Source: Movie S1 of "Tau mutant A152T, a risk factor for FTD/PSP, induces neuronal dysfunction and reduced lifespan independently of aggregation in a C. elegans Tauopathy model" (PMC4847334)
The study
The authors made transgenic C. elegans expressing full-length human tau (2N4R) in all neurons from the snb-1 promoter, either wild-type or carrying the A152T mutation, each in a lower- and a higher-expressing integrated line. They compare movement, neuron shape, transport and survival.

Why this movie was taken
It is part of the basic description of movement, one of four thrash-assay movies, one per line. It shows the lower-expressing wild-type tau line (Tau wt-lo) as day-1 adults in M9 buffer. By the methods, synchronized worms are put in 20 µl of M9 on a glass slide, left to settle for 1 min, and body bends are counted for 30 s. Single panel with several worms; no fluorescent marker is used for this assay (the line also carries a pharyngeal GFP transformation marker). No clock or scale bar is printed; frame interval, playback speed and scale are not stated. Many frames in the file are repeats (about 193 distinct of 720).

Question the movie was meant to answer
How, and how often, do worms of this line bend their bodies in liquid?

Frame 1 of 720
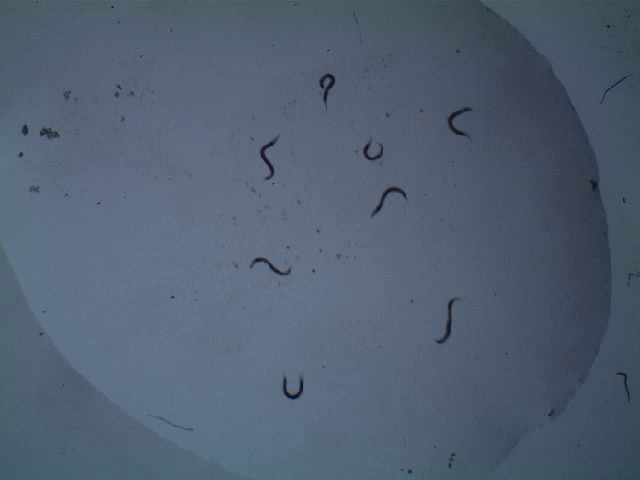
Eight day-1 adult worms lie in a drop of M9, each carrying full-length wild-type human tau in all its neurons at the lower of two expression levels. A body bend forms when cholinergic motor neurons contract the body-wall muscle on one side while GABAergic motor neurons relax the opposite side. Stretch feedback along the cord helps pass the bend from segment to segment. From other work, healthy adults in liquid make over four side-to-side thrashes per second, about two full bending cycles (PMC2729753), so thrashing is a sensitive readout of motor neuron output, although muscle health and arousal affect it too. Tau binds microtubules, and excess could impair axonal transport or synaptic release; the assay asks whether this dose slows or distorts the bending.

At this moment every worm is bent, in varied postures: some form a C or U, others hold an S with opposite curvatures in front and rear, the smallest is nearly a ring, and the top worm has one half curled into a tight hook. These shapes show no uniform rigid or limp posture. The ends of the U-shaped worm are smeared, probably because head and tail are sweeping fast during the exposure. One frame cannot give a bending rate, or show that these postures alternate or last.

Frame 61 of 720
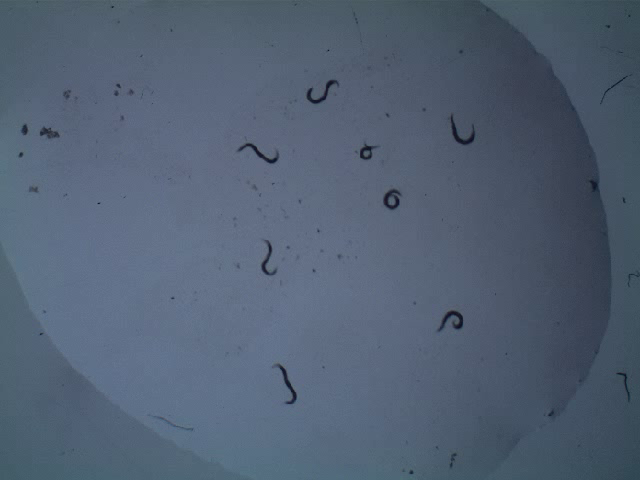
The worms are actively bending, but seven of the eight wind past the open C of normal swimming into closed or nearly closed coils, and some stay coiled across many samples. The upper-left worm goes from an S into a tight ring, remains ringed, then frees one end and unrolls back to an S. The worm below the smallest one coils, opens and coils again, the bottom worm closes into a coil and then unwinds, and the lower-right worm holds a ring before straightening and curling one end again. The worm left of centre rings only briefly and reopens to an S. The smallest worm tightens from a C into a loop and stays there. The upper-right worm passes from C to nearly straight, coils and reopens, so muscle relaxation still occurs. The top worm closes its hook into a loop and then opens it to an S.

Coiling suggests that contraction outlasts or outweighs the opposing drive. In other work wild-type worms only rarely form closed loops (PMC4595081), and coilers are often mutants with abnormal cholinergic signalling (PMC10163325); tau might disturb transmission here, but no control is shown. Most worms take up a new posture straight after frame 1, so time is probably missing there. Without a clock I cannot give bend rates.

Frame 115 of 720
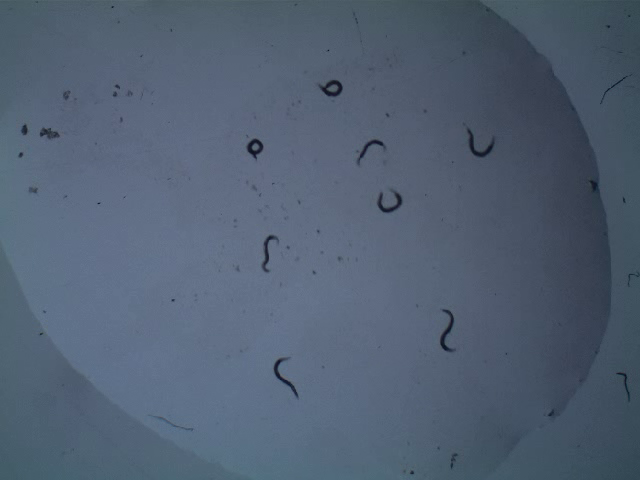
Coiling is an episode that individual worms enter and leave, while the circuit can still drive bends to both sides. The smallest worm, which seemed locked in a loop, opens through an S to nearly straight, then curves one way and afterwards the other. Its neighbour below uncoils, bends through J and S shapes, and nearly closes again. The lower-right worm briefly forms a ring, then returns to S and C postures. Meanwhile the top worm and the one below and left of it wind gradually from an S into coils and hold them across several samples, while others change posture between samples. The worm left of centre bends actively without coiling.

This recovery argues against fixed paralysis or permanently contracted muscle, and weakens my suggestion of a constant imbalance in motor drive. Intermittent failure to end a bend, perhaps through altered motor neuron signalling, fits better. Tau could contribute, but so could swimming-state changes or deep turning, and this movie has no non-tau control.

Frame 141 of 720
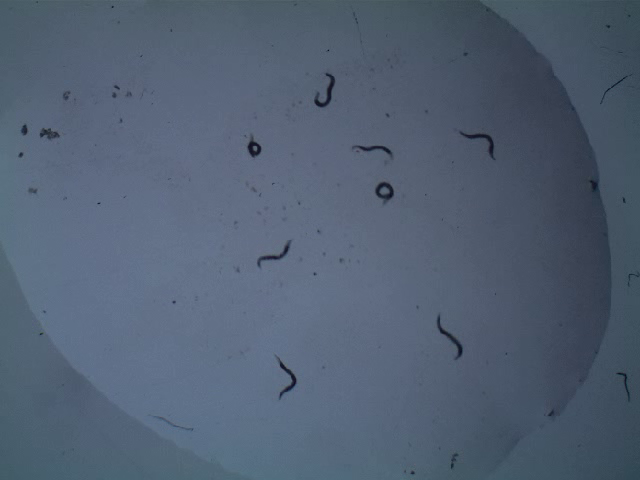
Bending still alternates between sides in most worms, and the coils here look like an exaggerated stage of that alternation. The worm below the smallest one shows this best: its U opens into an S, a new bend of opposite sign deepens at one end, and the body winds into a closed ring on that other side. So its muscle had released the old bend, and the new one then ran too far. Curvature probably spread along the motor circuit without opposing drive stopping it in time.

The worm left of centre, which had been bending freely since a brief early ring, now winds into a ring again and unrolls from one end back to an S. The smallest worm nearly closes, then reverses. The bottom and upper-right worms reverse their bends without coiling, and the top worm leaves its held coil. Only the worm below and left of it stays ringed throughout, so coil duration varies widely between genetically matched animals. Tau's contribution remains untested here.

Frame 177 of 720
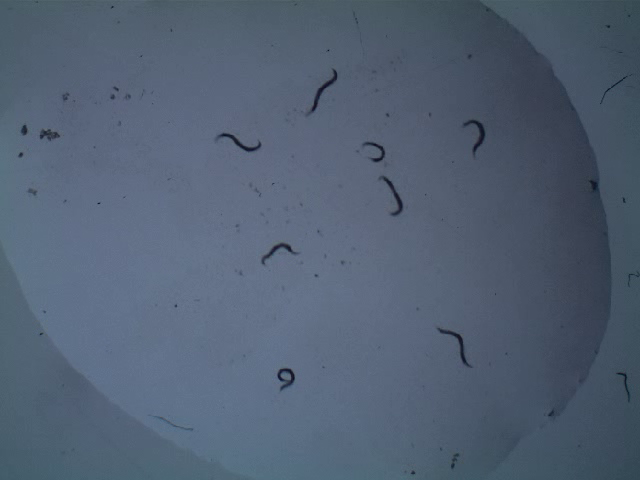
The worms end coils the way they end ordinary bends: muscle relaxes at one end first, and the release then spreads along the body. The worm below and left of the top animal, the last still ringed, frees one end while the other stays looped, then opens into a U and an S. The worm below the smallest one unrolls the same way and goes on bending. So even long-held coils are reversible, which further argues against locked muscle.

Entry is also regional. The bottom worm passes from C to S, then one end curls progressively into a loop, probably because local curvature keeps growing before opposing motor drive stops it. The smallest worm coils, opens and curves again.

The upper-right and lower-right worms reverse their bends without coiling. In the worm left of centre, one half swings repeatedly while the other keeps its hook, perhaps because bends propagate incompletely. The top worm unbends to a shallow S and then barely changes, so vigour varies too. Without a non-tau control, none of this can be assigned to tau.

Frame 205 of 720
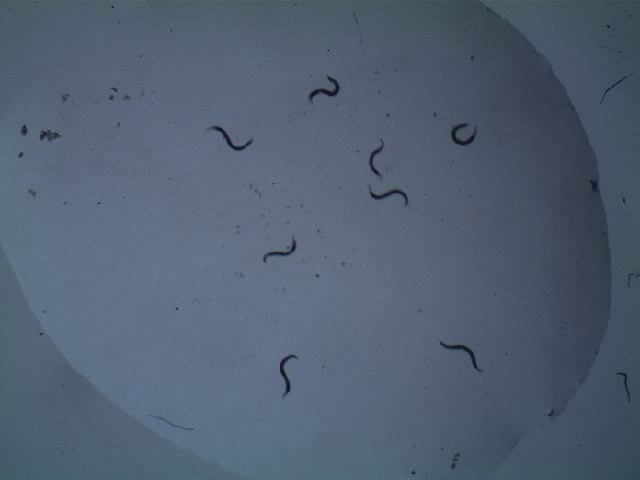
In most of these worms the motor circuit now completes ordinary bends and carries them along the body. In the worm below the smallest one, a hook forms at one end, deepens, shifts to mid-body as an arch, then nears the other end while the end it left bends the opposite way. That sequence suggests the stretch-linked relay along the cord works, with opposing drive arriving before this bend closes into a coil. The smallest worm opens its C and reverses repeatedly, and the lower-right and upper-left worms also swap sides.

Coiling persists as an episode: the bottom worm tightens to a full ring before unwinding into alternating bends, and the upper-right worm, which had been reversing without coiling, closes, opens and nearly closes again. The top worm leaves its pause with a deepening S, so its low vigour was temporary. The worm left of centre still swings one end while the other keeps its hook, supporting incomplete propagation there. Whether tau causes this remains open.

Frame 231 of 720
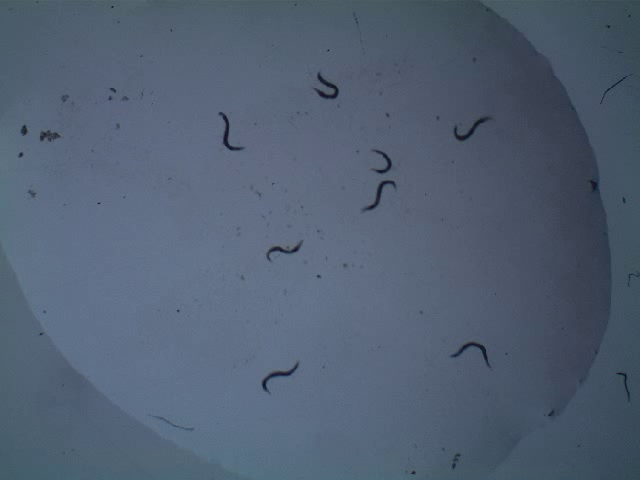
The motor circuit builds a coil and releases it within a few postures. In the worm below the smallest one, a hook appears at one end, tightens to a curl and closes into a ring, and the body is an S one posture later. The earlier note read this animal as stopping its bends short of a coil; that was only a phase. The upper-left worm also goes from a shallow bend to a tight curl and back, while the upper-right worm holds a deep C, tightens it into a ring, then swings one end free. Coiling therefore looks like a variable overshoot of bending, probably because opposing drive arrives late.

The bottom, lower-right and smallest worms reverse sides without closing. The top worm keeps its S and then folds more tightly, so its deep curvature persists.

Most worms change more per step near the end. For independent animals that suggests missing frames, not shared arousal, so how fast these coils closed and opened cannot be judged. Tau's role remains untested here.

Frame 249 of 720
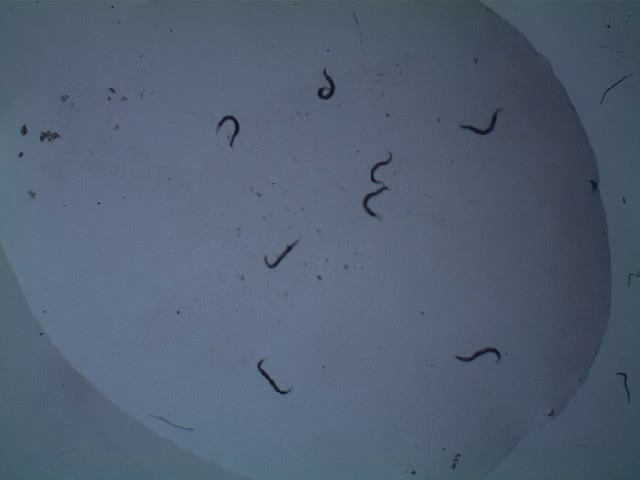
The motor circuit is passing bends along the body in some worms while coiling in others. The lower-right worm gives the fullest sequence: an arch is followed by an opposite bend at the right-hand end, which deepens, takes over mid-body as a U, and then lies toward the left end with a new arch at the right. This order fits a proprioceptive relay between motor neurons. Most worms change a lot between successive postures here, though, probably because frames are missing, so the direction of travel, and which end is the head, stay tentative. The smallest worm also reverses its C repeatedly.

The bottom worm goes from an S to a closed ring, holds it briefly, then opens from one end until nearly straight. The top worm unfolds from its U to an S, then one end winds into a tight loop while the other stays extended, so excess curvature can be local.

The worm left of centre finally reverses its persistent hook, so my suggested incomplete propagation there was at most temporary. The upper-left worm sustains and deepens its hook. Tau's role remains untested.

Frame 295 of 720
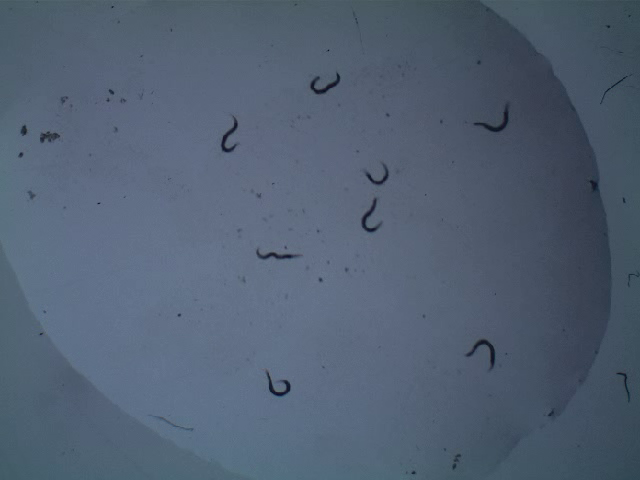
The motor circuit alternates bends steadily in some worms, while in others it overshoots or holds one side. The upper-right worm swings between a U and an arch several times without coiling. The smallest worm and its neighbour below touch but keep reversing, so contact does not stop the rhythm.

The lower-right worm, which had been passing complete bends along its body, curls almost into a ring, then opens only to an arch that persists. Release from a coil is therefore not always followed promptly by an opposite bend, perhaps because opposing drive is weak or late. The bottom worm does reverse, through an S, before one end winds into a loop. The top worm leaves its loop for a U, and the upper-left worm finally releases its hook.

The worm left of centre flattens from a U to several small bends along one body. That resembles the shorter wave of crawling, though rolling out of plane could also do it. Tau's role remains untested.

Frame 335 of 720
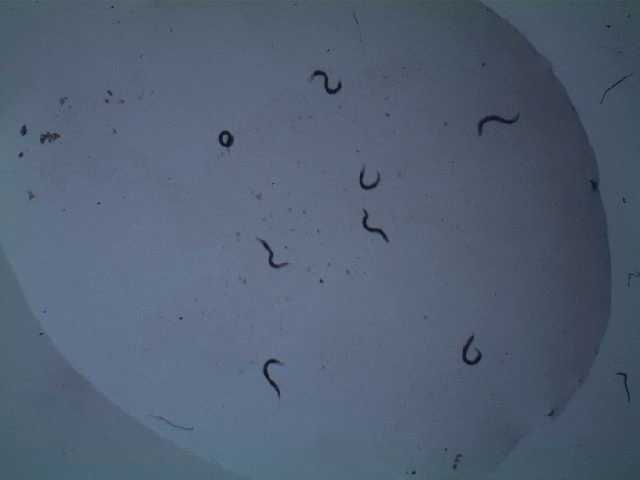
The motor circuit still produces opposing bends, but in several worms the new bend overshoots into a coil. The lower-right worm shows this clearly: its arch gives way to an S as an opposite bend grows from the left end. That bend takes over the body, closes into a ring, then loosens from one end. My earlier reading of weak or late opposing drive after its arch was incomplete, because the opposite bend did arrive and then ran too far. Probably curvature keeps building because the signal that should end each bend comes late.

The worm left of centre loses its crawl-like small bends as one end hooks and winds into a ring, then opens to an S. The bottom worm uncoils and swaps sides, while the upper-left worm closes tightly. The smallest worm keeps reversing without coiling. The top worm nearly straightens, pauses, then rebuilds a deep S, so its muscle can relax and re-engage. Tau's role remains untested.

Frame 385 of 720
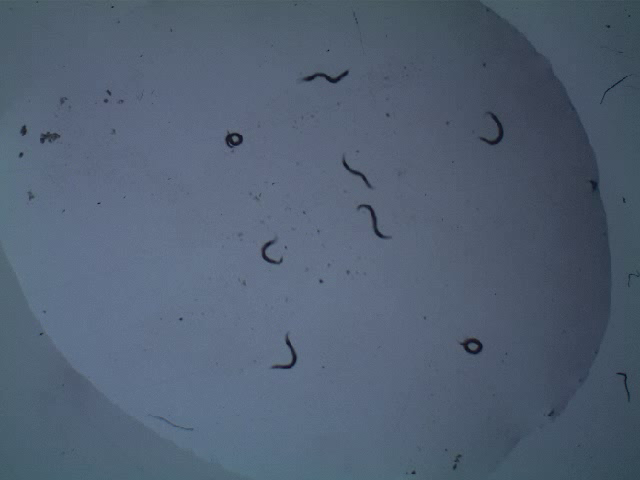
The motor circuit can overshoot to either side in the same animal, so coiling is not a fixed dorsal or ventral bias. The lower-right worm opens its loop until almost straight, passes through an S, then bends the same end the opposite way until it closes into a ring. From other work, deep omega turns are mostly ventral, so a coil on each side fits poorly with turning alone, unless the worm rolled between coils. Late termination of each bend remains the better guess.

The upper-left worm nearly straightens, then recoils within this interval. The upper-right worm closes and unwinds from one end. The top worm forms a loop, opens to a U and flattens into several small bends, as the worm left of centre did earlier, so short-wave posture is not peculiar to one animal.

The bottom and smallest worms alternate sides without coiling, so the rhythm generator still works. Tau's contribution remains untested here.

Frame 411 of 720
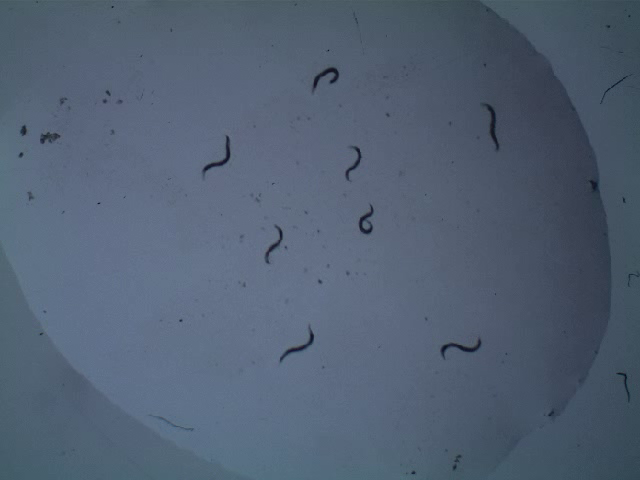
The motor circuit releases coils into renewed bending: the upper-left worm frees one end of its ring, opens to a hooked S and then bends the other way. The lower-right worm recovers less directly: it unrolls to a C, curls once more until its ends almost meet, and only then opens to an S. Relaxation and opposing drive both return after a coil, so coiling interrupts the rhythm without abolishing it.

The worm below the smallest one supports overshoot to either side. Its hook closes into a ring, holds briefly and unwinds to an S; then the opposite bend in that S grows until the other end loops. Delayed termination of each bend would explain this, though the ring's side is inferred from the hook before it.

The bottom and smallest worms and the worm left of centre alternate sides without closing, and the upper-right worm reverses a C it had held. The top worm keeps its short-wave posture for several samples before one end curls deeply, suggesting it switches between shallow and large bends. Tau's role remains untested here.

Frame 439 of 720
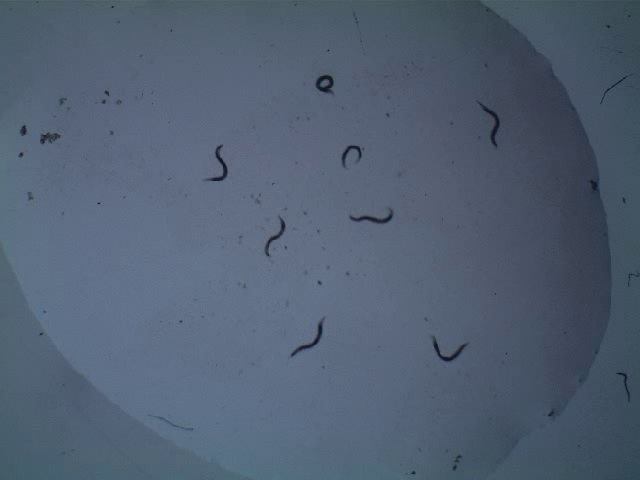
The motor circuit appears to run a fairly regular rhythm in three worms while holding another in a coil. The lower-right worm passes from arch to U and repeats that order, and the worm left of centre and the bottom worm return to similar postures about as often. Mid-body curvature left of centre comes back to the same side every third distinct posture. That fits intact rhythm generation, but with so few postures per cycle a faster bend could masquerade as this one, and no clock converts it to a rate. In the bottom worm the upper end swings most, so curvature probably fades along the body.

The top worm shows the contrasting state: its hooked end winds into a ring that stays closed for the rest of the interval, so opposing drive fails to open it while neighbours complete cycles. The worm below the smallest one unwinds to nearly straight, then forms a U and an arch without coiling, and the smallest worm nearly closes but reverses.

The upper-left worm reverses its C, then largely holds an S, so a bend can persist without a coil. Tau's role remains untested.

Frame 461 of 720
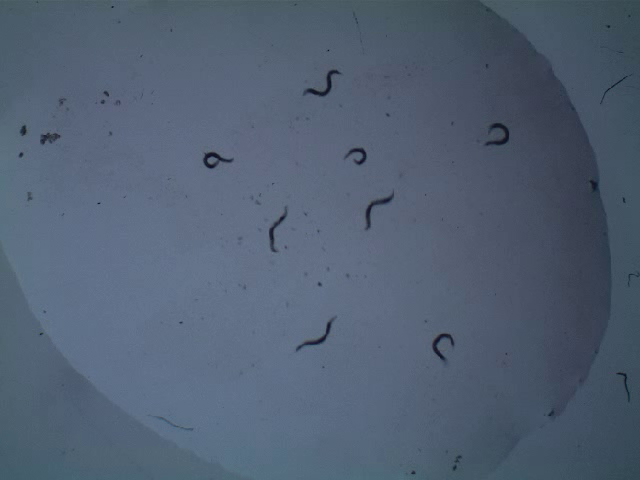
The motor circuit switches between rhythmic bending and coiling within the same animal. The lower-right worm, which had been cycling regularly, passes from a U to an S. Its left-end hook then deepens into a loop before loosening to a C, so a regular rhythm does not protect it from overshoot.

The top worm does the reverse: one end slips out of its ring, the body opens to an S, and the S then flattens. No full set of alternating bends has followed yet. The upper-left worm leaves its held S through a C into a ring, then begins to free one end. The smallest worm closes fully, yet soon bends to the opposite side, probably because opposing drive arrives sooner there.

The upper-right worm reverses its C through an S. The bottom worm and the one left of centre keep making shallow alternating bends. Coil entry looks episodic, not fixed per animal; tau's role remains untested.

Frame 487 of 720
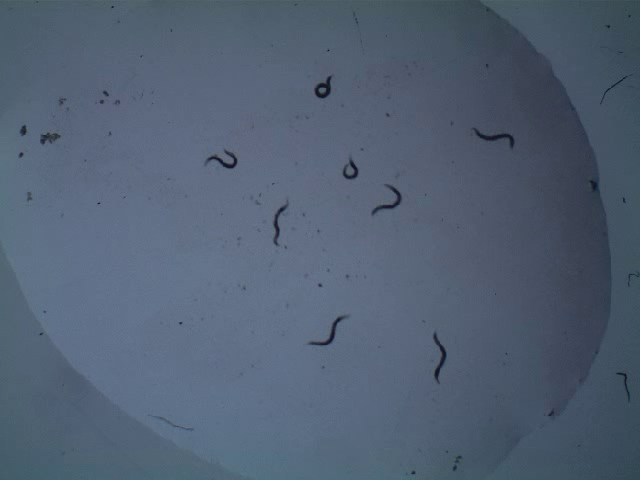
The motor circuit seems to build some coils more slowly than it releases them. In the upper-right worm, one end hooks and winds tighter over several postures until the body closes, then the coil loosens to an open loop and is a shallow S one posture later. Probably curvature accumulates while the terminating signal is late, and muscle relaxes more readily once opposing drive arrives. Several neighbours also change sharply in the last of these steps, so frames may be missing and the speed of release is uncertain.

The top worm's release was brief: its S deepens and one end winds back into a ring that stays closed to the end of this interval. The smallest worm opens its C through an S, bends the opposite way and closes into a loop, so my guess that opposing drive arrives sooner there does not hold generally.

The upper-left worm uncoils into an S that deepens again, and the lower-right worm reverses sides without closing. The worm left of centre makes one deep hook, then returns to small bends, while the bottom worm and the one below the smallest keep alternating. Tau's role remains untested.

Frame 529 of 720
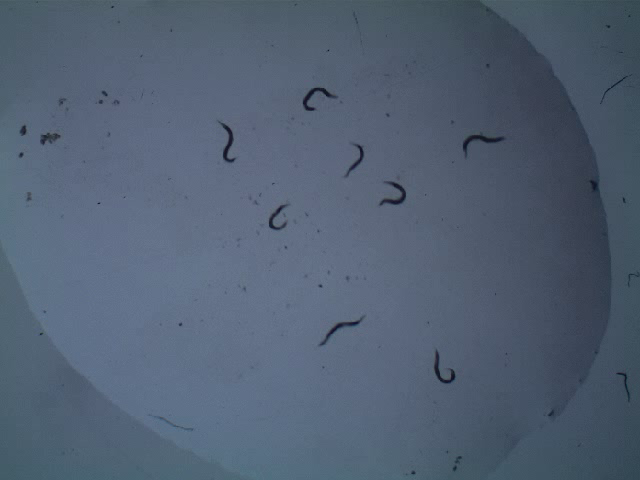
The motor circuit also releases some coils gradually. The upper-left worm winds from a hooked S into a ring, holds it, then frees one end while the other stays looped, and only later opens to an S. My earlier "built slowly, released fast" pattern therefore does not hold for every animal. Relaxation probably waits for opposing drive to travel from the freed end to the looped one. The top worm leaves its long-held ring for a C, but keeps that curvature without a full reversal, as if the coil-side drive weakens before the opposite side takes over.

The worm left of centre switches from alternating small bends to holding one side, and that bend deepens towards closure. The lower-right worm nearly closes, straightens, then hooks again.

The smallest worm leaves its loop and reverses repeatedly, as do its neighbour below and the upper-right worm, while the bottom worm keeps making shallow alternating bends. Rhythm generation thus persists beside prolonged bends; tau's role remains untested.

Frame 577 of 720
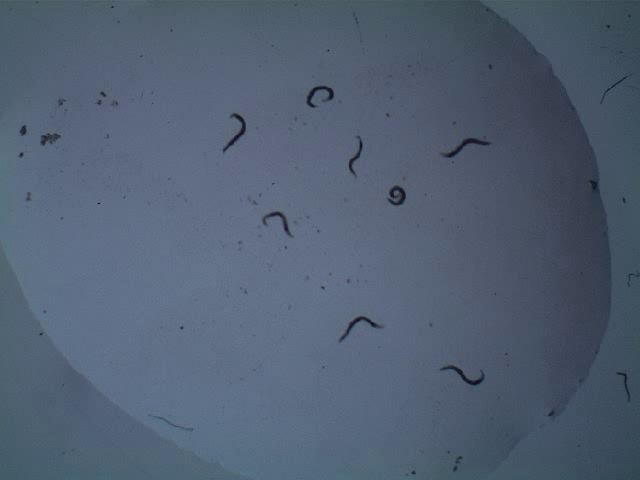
The motor circuit can hold a coil through several of its neighbours' bends before letting it go. The worm left of centre finishes closing and stays a tight ring while the smallest worm swaps sides. One end then slips free while the rest stays looped, and a posture later the body is nearly straight apart from a hook at one end. The held coil was probably actively driven, with release starting when that drive dropped or opposing drive finally arrived, and it began at one end as in earlier coils.

The top worm shows a milder, one-sided version: its curve relaxes to a shallow hook, deepens to a U, relaxes and then nearly closes, always facing the same way. The drive on that side seems to wax and wane without the opposite side taking over. The worm below the smallest one, recently alternating, holds a U, passes through an S and winds to a tight spiral, so regular bending again gave no protection.

The upper-right, lower-right and bottom worms keep alternating without closing, and the upper-left worm reverses its C. Tau's role remains untested.

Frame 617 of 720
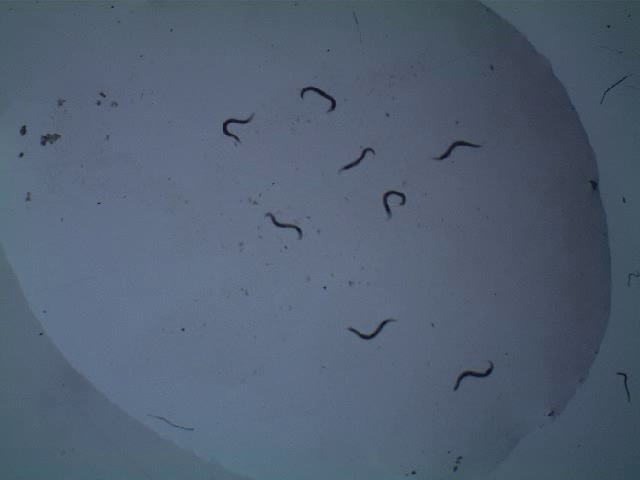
Opposing drive returns differently after each coil, so ending a coil and restarting alternation are probably separate steps. The worm below the smallest one holds its tight spiral while the bottom worm swaps sides, then slips one end free and opens to a hook. It next bends into a C and curls again, apparently toward the same side. The top worm likewise closes, opens from one end and stays arched without a full reversal. In both, the coil-side drive seems to weaken without the opposite side taking over.

The worm left of centre shows the full recovery: recently ringed, it now alternates small bends regularly. The smallest worm again coils from one end, its hook deepening stepwise to a ring, then opens from the other end to an S.

The lower-right worm nearly closes but reverses in time, and the upper-left worm's bend shifts from one end to the other before reversal, fitting an intact relay. The bottom and upper-right worms keep alternating. Tau's role remains untested.

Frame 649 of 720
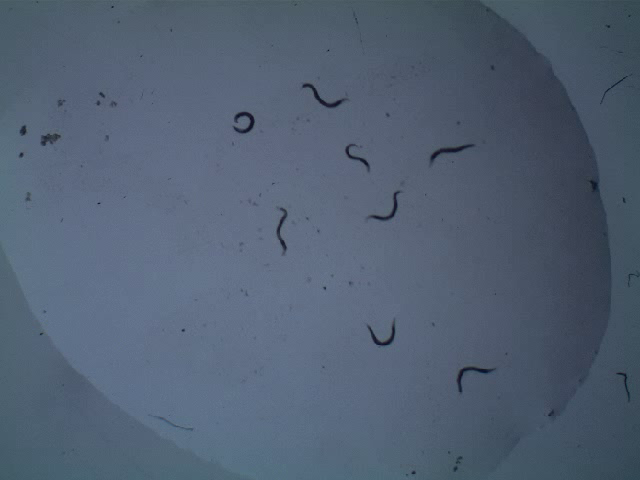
The motor circuit brings in the opposite side in the two worms that had seemed unable to recruit it. The top worm straightens from its arch, then bends the other way at one end while the far end keeps a remnant of the old curve. The worm below the smallest one opens its curl through an S and forms a J on the other side. So, correcting my last note, opposing drive there was delayed or weak, not absent.

Full alternation still gives no lasting protection. The worm left of centre hooks one end, closes into a ring, then opens to nearly straight. The smallest worm tightens stepwise from an arch to a loop, then loosens to a curl and on to an S. In the upper-left worm, a C gives way through an S to an opposite bend that grows into a ring, again fitting late termination of an otherwise normal reversal.

The upper-right worm and the two lowest keep bending without closing. Tau's role remains untested.

